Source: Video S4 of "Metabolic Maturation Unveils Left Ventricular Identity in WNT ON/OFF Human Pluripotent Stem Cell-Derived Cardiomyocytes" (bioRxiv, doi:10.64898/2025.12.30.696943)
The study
The authors make cardiomyocytes in flat 2D culture by switching WNT signalling on (CHIR99021 for 24 h) and then off (IWP2, days 3 to 5). They replate the cells on day 12, enrich cardiomyocytes with lactate selection, and from day 24 keep them in either control medium (RPMI/B27 with insulin) or a metabolic maturation medium (low glucose, fatty acids, dexamethasone, T3 hormone, PPAR-alpha agonist). They ask how the medium affects the cells' structure, function and identity.

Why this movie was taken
It is the control half of a pair; Video S5 shows day 38 cells given maturation medium. The paper cites the pair where it compares cell morphology. Single panel, transmitted-light greyscale widefield time-lapse, with no fluorescent marker. These experiments used 12 µM CHIR; the line is probably the FN2.1 human iPSC line, but this is not stated for the movie. No clock or scale bar is visible in the frames supplied, and the frame interval and playback speed are not given.

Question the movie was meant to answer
What are the shape, arrangement and movement, if any, of day 38 cells kept in control medium, for comparison with cells in maturation medium?

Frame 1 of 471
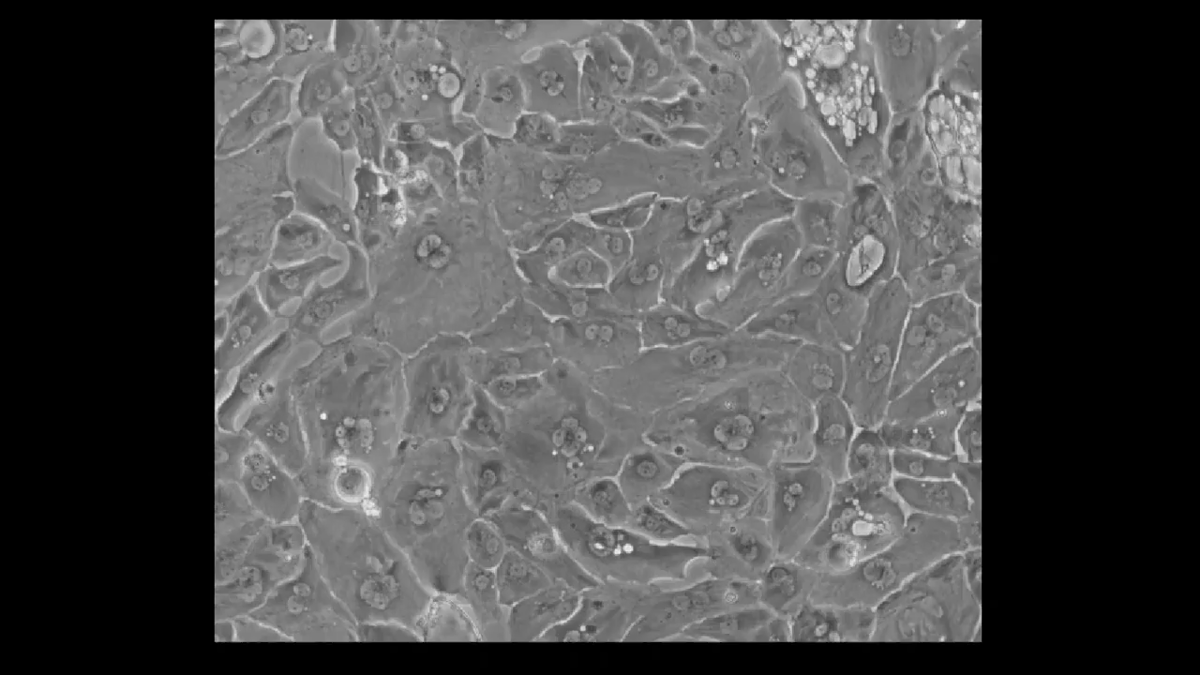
These are human cardiomyocytes made from pluripotent stem cells by switching WNT on, then off, and kept to day 38 in insulin-containing control medium. In such cells, membrane depolarisation lets calcium in through L-type channels, the sarcoplasmic reticulum releases more, and myosin pulls on actin in the sarcomeres; gap junctions pass the excitation on and adherens junctions and desmosomes transmit the pull. Cells in this kind of medium usually stay fetal-like, relying heavily on glycolysis. The movie provides the baseline shape, arrangement and motion against which the lipid- and hormone-based maturation medium is judged.

Here the cells form a nearly confluent sheet of broad, flat polygons with no shared long axis, as expected where nothing guides alignment and the cells spread on a stiff flat surface. Their sizes vary widely. Many hold two nuclei, and several of the largest hold a rosette of rounded nuclear profiles, suggesting division without cytokinesis, fusion, or lobed nuclei; a still cannot separate these. Two cells are packed with refractile vesicles, probably swollen vacuoles or lipid, and a few rounded bodies may be dying cells. Sarcomeres are not resolved, so cardiac identity rests on the protocol, and a single frame cannot show whether the sheet beats.

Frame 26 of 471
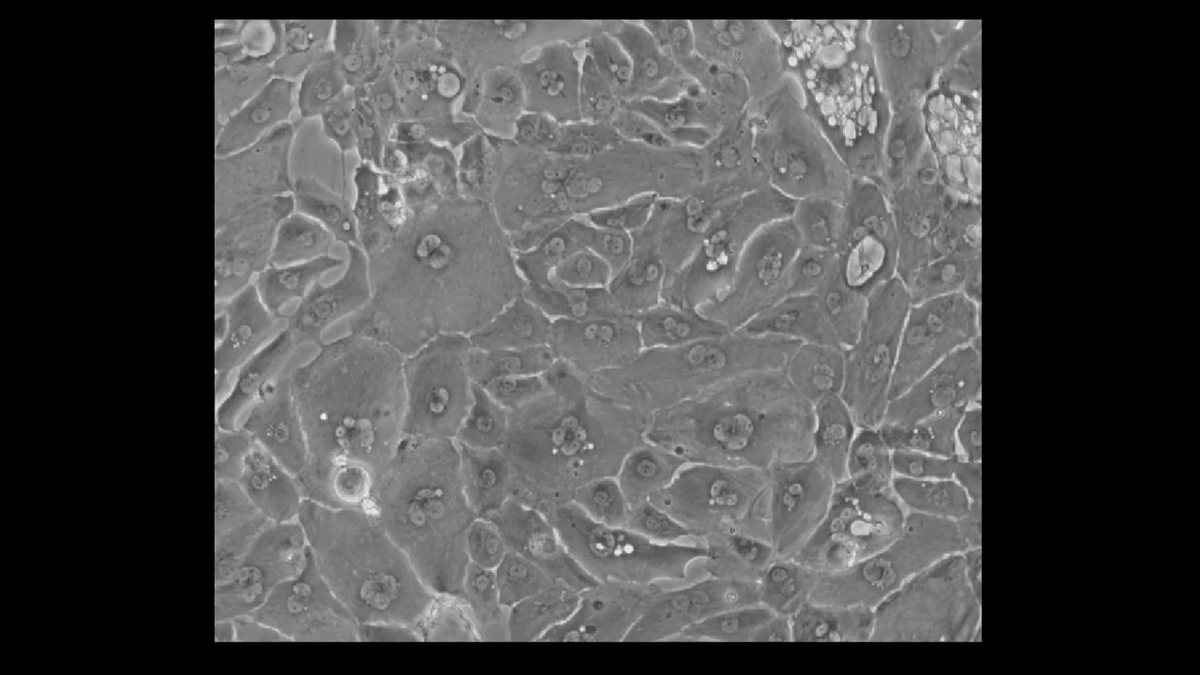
The sheet appears to complete one contraction and relax. Between frames 1 and 9, cells across much of the field develop dark, uneven relief around their nuclei, and some nuclei shift slightly. By frame 13 most of this has smoothed out, and the cells then stay flat to frame 26. Their outlines barely move, so the myosin probably pulls against firm attachments to substrate and neighbours, briefly thickening and buckling the cells more than shortening them. A focus shift is less likely, since the vesicle-filled cells and rounded bodies keep their appearance.

The nearly simultaneous change in many cells fits excitation passing through gap junctions, though no wavefront is resolved. The relaxation would follow calcium return to the sarcoplasmic reticulum through SERCA and its export by the sodium-calcium exchanger. This movement adds support for the cardiac identity that the still could not show, and indicates that frame 1 was probably caught during contraction. One event does not establish a rhythm. Cell arrangement and the clustered nuclei persist.

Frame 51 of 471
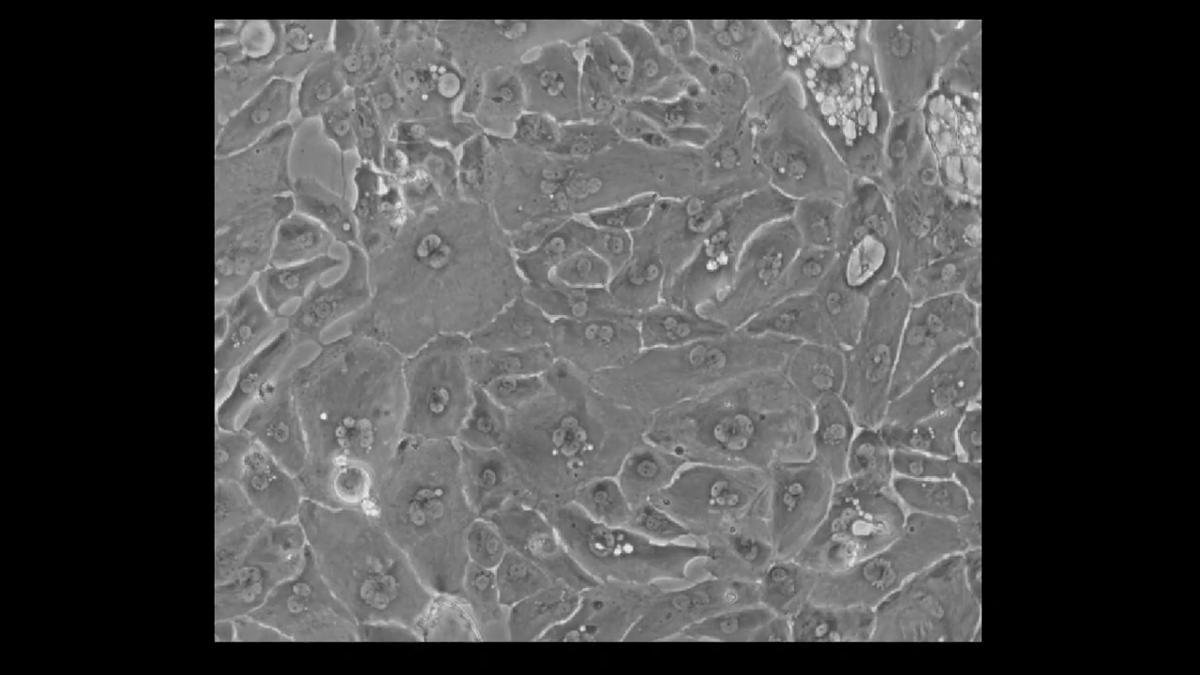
The sheet rests for most of this interval, then appears to start a second contraction. From frame 26 to 47 the cells stay flat and their nuclei hold position. By frame 51, uneven relief returns around nuclei in widely separated cells, including the cell beside the bright oval body and a large multinucleate cell near the lower edge, while most cell borders hold still. The same kind of change marked the first contraction, so the sheet is probably beating repeatedly with a rest longer than each contraction, although two events are too few to judge regularity.

During such a rest, immature stem-cell-derived cardiomyocytes often depolarise slowly by themselves: they have little of the inward-rectifier potassium current (IK1) that stabilises resting voltage, while HCN channels and calcium release push it toward threshold. Pacing from cells outside the field is equally possible here. Without a frame interval, the rate cannot be calculated.

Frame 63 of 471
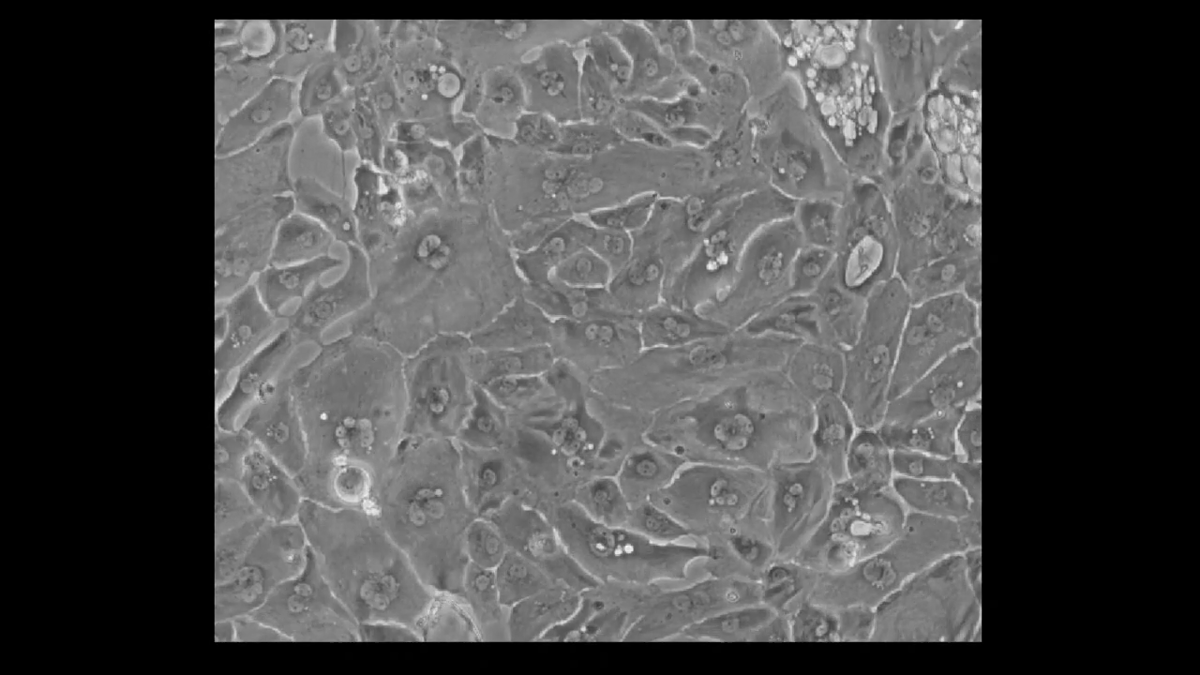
The sheet carries the second contraction to its peak and begins to relax. Relief deepens from frame 51 to about 57, when dark folds surround nuclei in cells near the vesicle-filled pair and in the large multinucleate cells, then holds to about 61. The bright oval body shifts slightly, probably carried by the contracting cell beneath it, while most borders stay nearly fixed, again suggesting pulling against anchored edges.

Relaxation is uneven. By frame 63 the large cell above the ringed round body has smoothed, whereas its binucleate neighbour and the central multinucleate cell remain creased. One shared beat thus appears to end at different times, perhaps because cells differ in action-potential duration, calcium removal by SERCA and the sodium-calcium exchanger, or myofibril content; passive stretch by neighbours could also prolong creasing. The very broad cell with paired nuclei folds more weakly: at 57 it shows shallow streaks radiating from its nuclei and a few dimples near its margins, some still present at 63. It may be a weakly contracting cardiomyocyte or a cell pulled by others; without a marker, this cannot be decided.

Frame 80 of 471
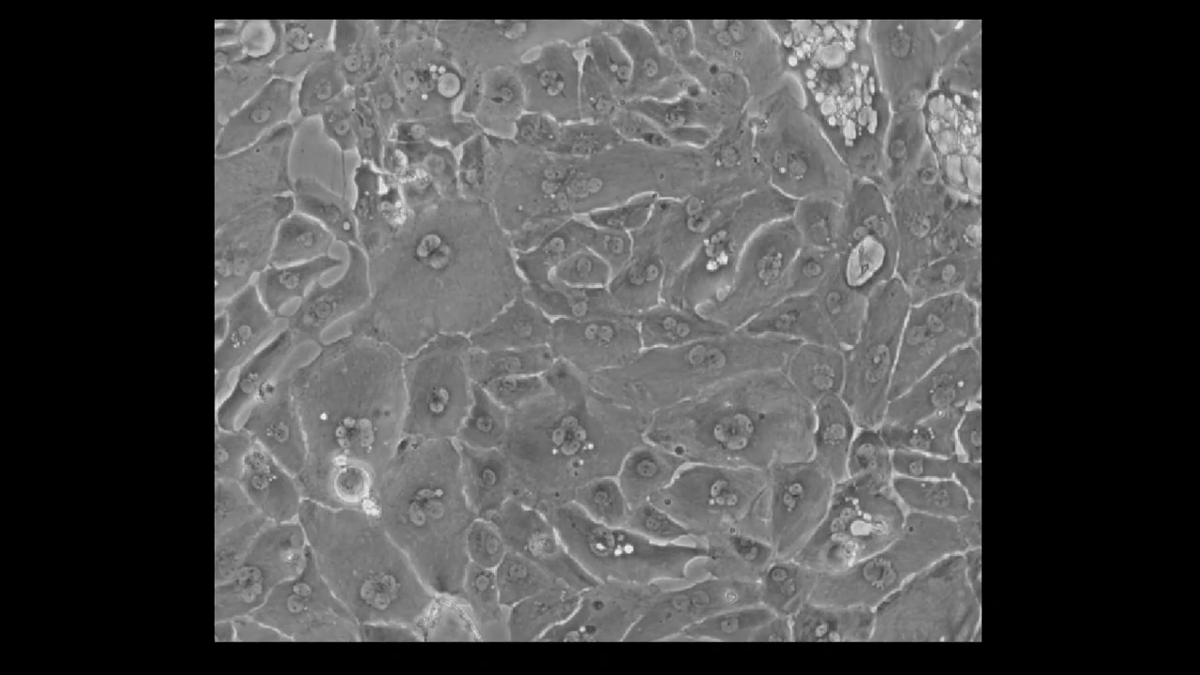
The sheet finishes relaxing and returns to rest. The creases still present at frame 63, in the central multinucleate cell, its binucleate neighbour and the narrow cells toward the bright oval body, fade mostly by frame 66 and are nearly gone by about 69 to 71. These cells were therefore late to relax rather than held in contracture, so each can still lower its calcium enough for myosin to release actin. Nuclei and borders settle back to nearly their earlier resting positions, which suggests elastic recoil, probably from titin, the cytoskeleton and stretched attachments, with no lasting slippage between cells.

From about 71 to 80 the sheet stays flat, with no new contraction. The same stage of relaxation falls near frame 15 in the first beat and near 67 in the second, putting the beats roughly 52 frames apart. If a steady pacemaker drives them, the next should begin around frames 100 to 102, since the second began near 48 to 50; its timing will test regularity.

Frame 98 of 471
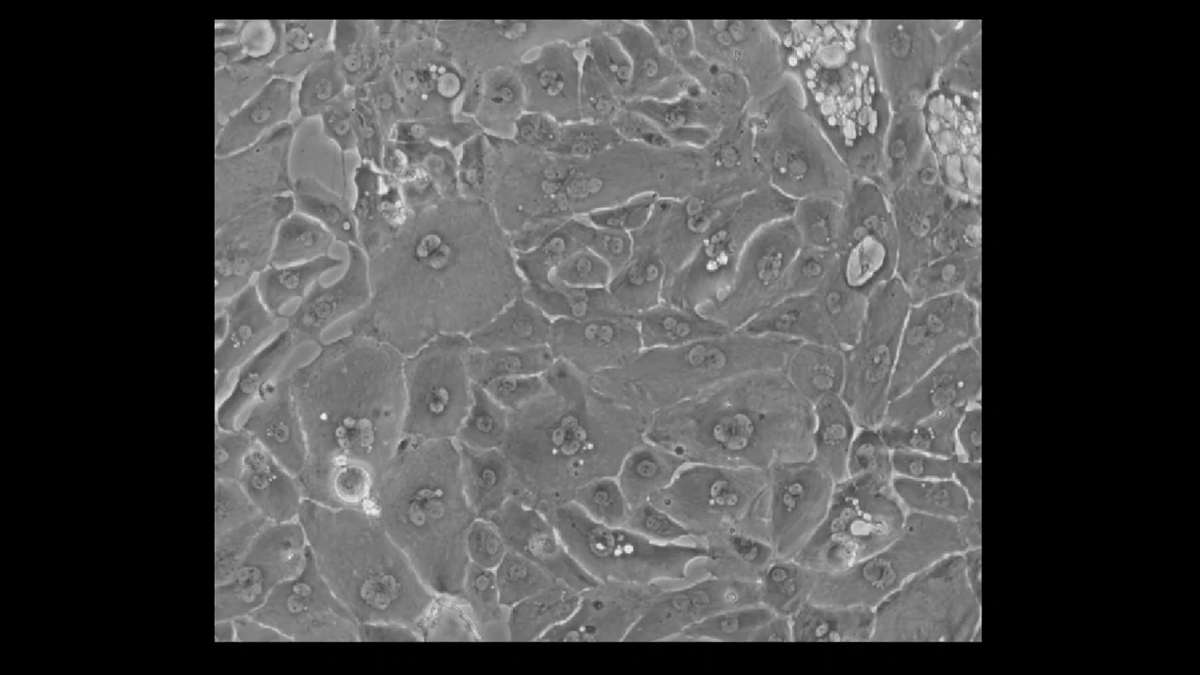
The sheet stays in its rest between beats. From frame 80 to 98 no relief returns around the nuclei, including in the central multinucleate cell and the cells beside the bright oval body, which contracted clearly last time. Nuclei, borders and vesicles hold position.

The quiet is informative: no cell visibly twitches alone between the shared beats. Gap-junction coupling would explain this, because resting neighbours draw off current from any cell that depolarises early and keep it below threshold. It could also be that few cells in this field can pace themselves. The stillness also suggests that resting calcium stays too low for visible contraction, though small local calcium releases would not show here.

Rest has now lasted about 27 to 30 frames, against about 33 between the first two beats, so the absence of a contraction by frame 98 still fits a next beat near frames 100 to 102.

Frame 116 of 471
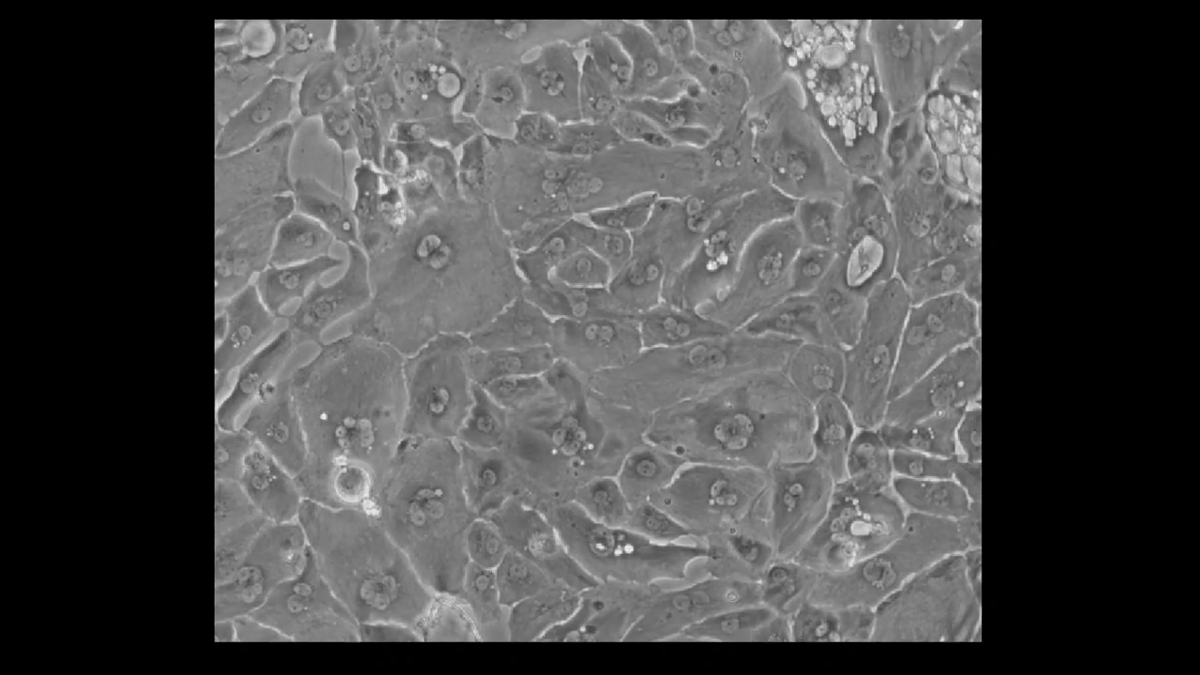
The sheet fires its third contraction at the predicted time. Most cells are flat at frame 99; the cell beside the bright oval body starts to fold at 100 to 101, creases spread across much of the field by 104, are deepest around 107 to 111, and are largely gone by 116. Both cycles so far last about 50 to 52 frames, which supports a steady pacemaker, inside or outside this field, though three beats are still few.

Relaxation follows the same order as before. The large cell above the ringed round body smooths by about 113 to 114, while its binucleate neighbour is still creased, and the central multinucleate cell keeps faint folds at 116. This repetition points to stable differences between cells, perhaps in action-potential duration, SERCA activity or mechanical load. Folds run in different directions in neighbouring cells, so their myofibrils probably lack a common axis.

The very broad cell with paired nuclei develops faint folds near its lower border; it may contract weakly or be pulled by its neighbours. Borders and nuclear clusters otherwise keep their arrangement.

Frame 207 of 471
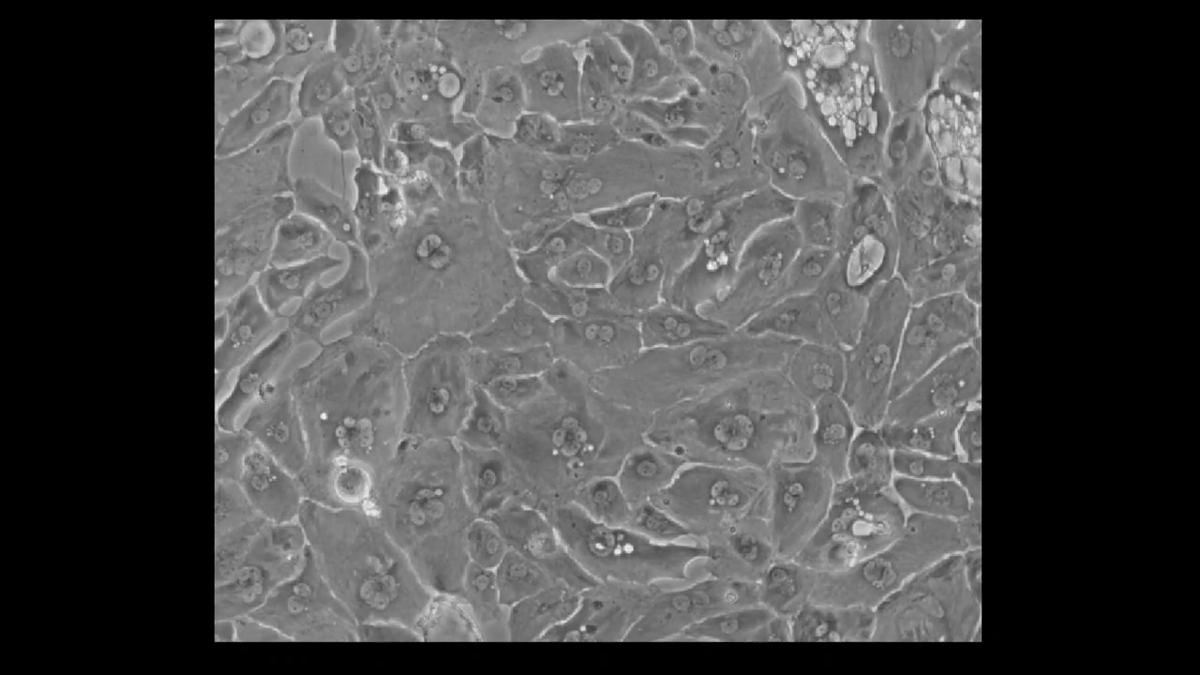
The sheet keeps beating steadily: it rests after the third beat, completes a fourth contraction, rests again and starts a fifth. The fourth begins near frame 150 to 152, is deeply creased at 157 to 163, largely smooth by 169 and flat through about 201. By 207 relief has returned, from an onset near 203 to 205. Onsets near 50, 102, 152 and 205 give cycles of 50 to 53 frames, which strengthens the case for a stable pacemaker, though its location stays unknown.

At 207 the cell beside the bright oval body and the narrow cell between the two vesicle-filled ones are already clearly folded, while the central multinucleate cell is still almost flat. The cell beside the oval body was also first near 50, 100 and 150, so the order of folding repeats, either because excitation reaches it first or because it develops force or buckles sooner. The nuclei of the central cell have already shifted by 205, so its delay lies in folding; whether neighbours are pulling it or it is itself contracting cannot be told.

Borders, vesicles and nuclear clusters return to the same places after each beat, so repeated pulling causes no visible rearrangement.

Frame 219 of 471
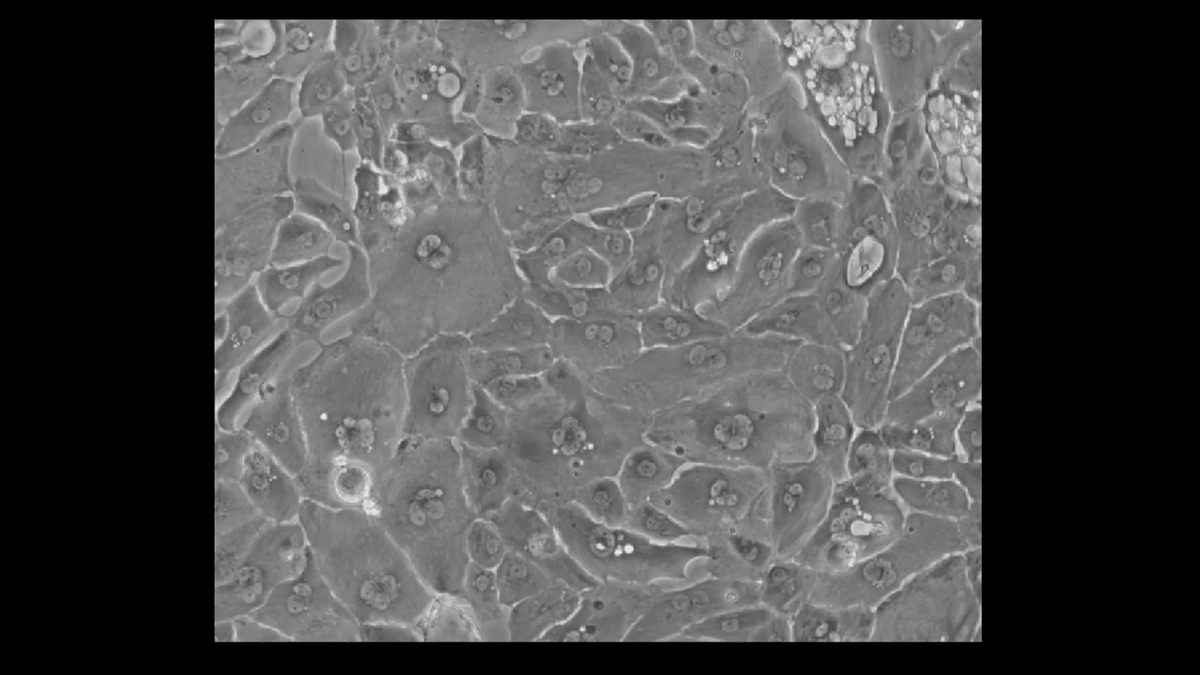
The sheet completes the contraction that was starting at frame 207, and its phases are easy to separate. Folds deepen across most cells by about 209 to 211, hold to about 215, ease at 217 and are mostly gone by 219. A hold before release fits the long cardiac action potential: L-type calcium current sustains the plateau, and force falls once potassium currents repolarise the membrane and calcium is cleared. Voltage and calcium are not measured here. From its onset near 203 to 205 the whole event takes about 15 to 17 frames, so cells contract for roughly a third of each cycle.

The large cell above the ringed round body is again smoother by 217, while the central multinucleate cell is still creased, so the relaxation order repeats. The very broad cell with paired nuclei shows faint oblique streaks that vanish by 219 with those of its binucleate neighbour, after the large cell has begun to smooth; weak contraction and passive stretch both remain possible. Faint shading persists at 219 in the cell below the nearer vesicle-filled one, probably the last of its relaxation.

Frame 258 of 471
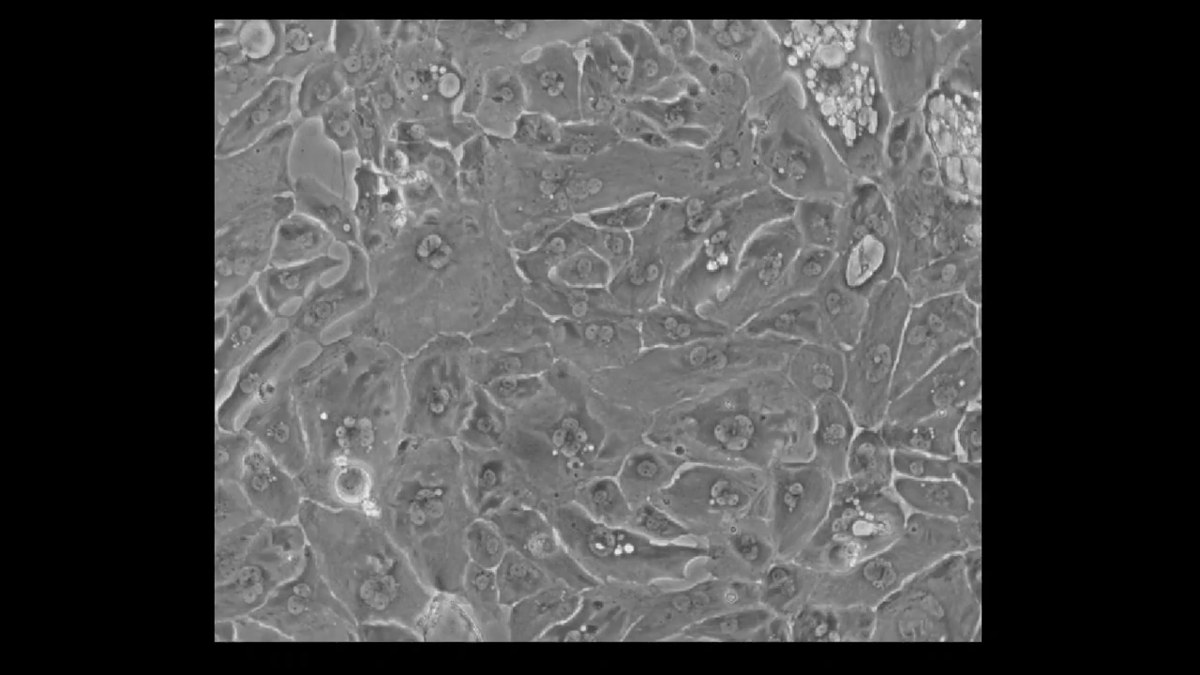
The sheet rests through one more full diastole and then fires its next contraction on schedule. Cells are flat from about frame 225 to 250, movement begins near 252 to 254, and by 258 folds surround nuclei across much of the field. With the last onset near 203 to 205, this cycle lasts about 49 frames, so the steady pacemaker idea holds.

No partial twitch appears during the rest, which argues against obvious after-contractions, the kind produced when an overloaded sarcoplasmic reticulum leaks calcium in waves; a very brief twitch could have been missed.

The cell beside the bright oval body and the narrow cell between the vesicle-filled pair are folded by 254, before the cell below the nearer vesicle-filled one. At 258 the binucleate neighbour of the large cell above the ringed body is also clearly creased, while the central multinucleate cell is only lightly folded. This matches the state at 207. The central cell's nuclei have nevertheless shifted by 254, so it moves on time and folds late, which suggests that neighbours pull it first or that its surface needs more tension to buckle. The very broad cell again shows only faint mottling.

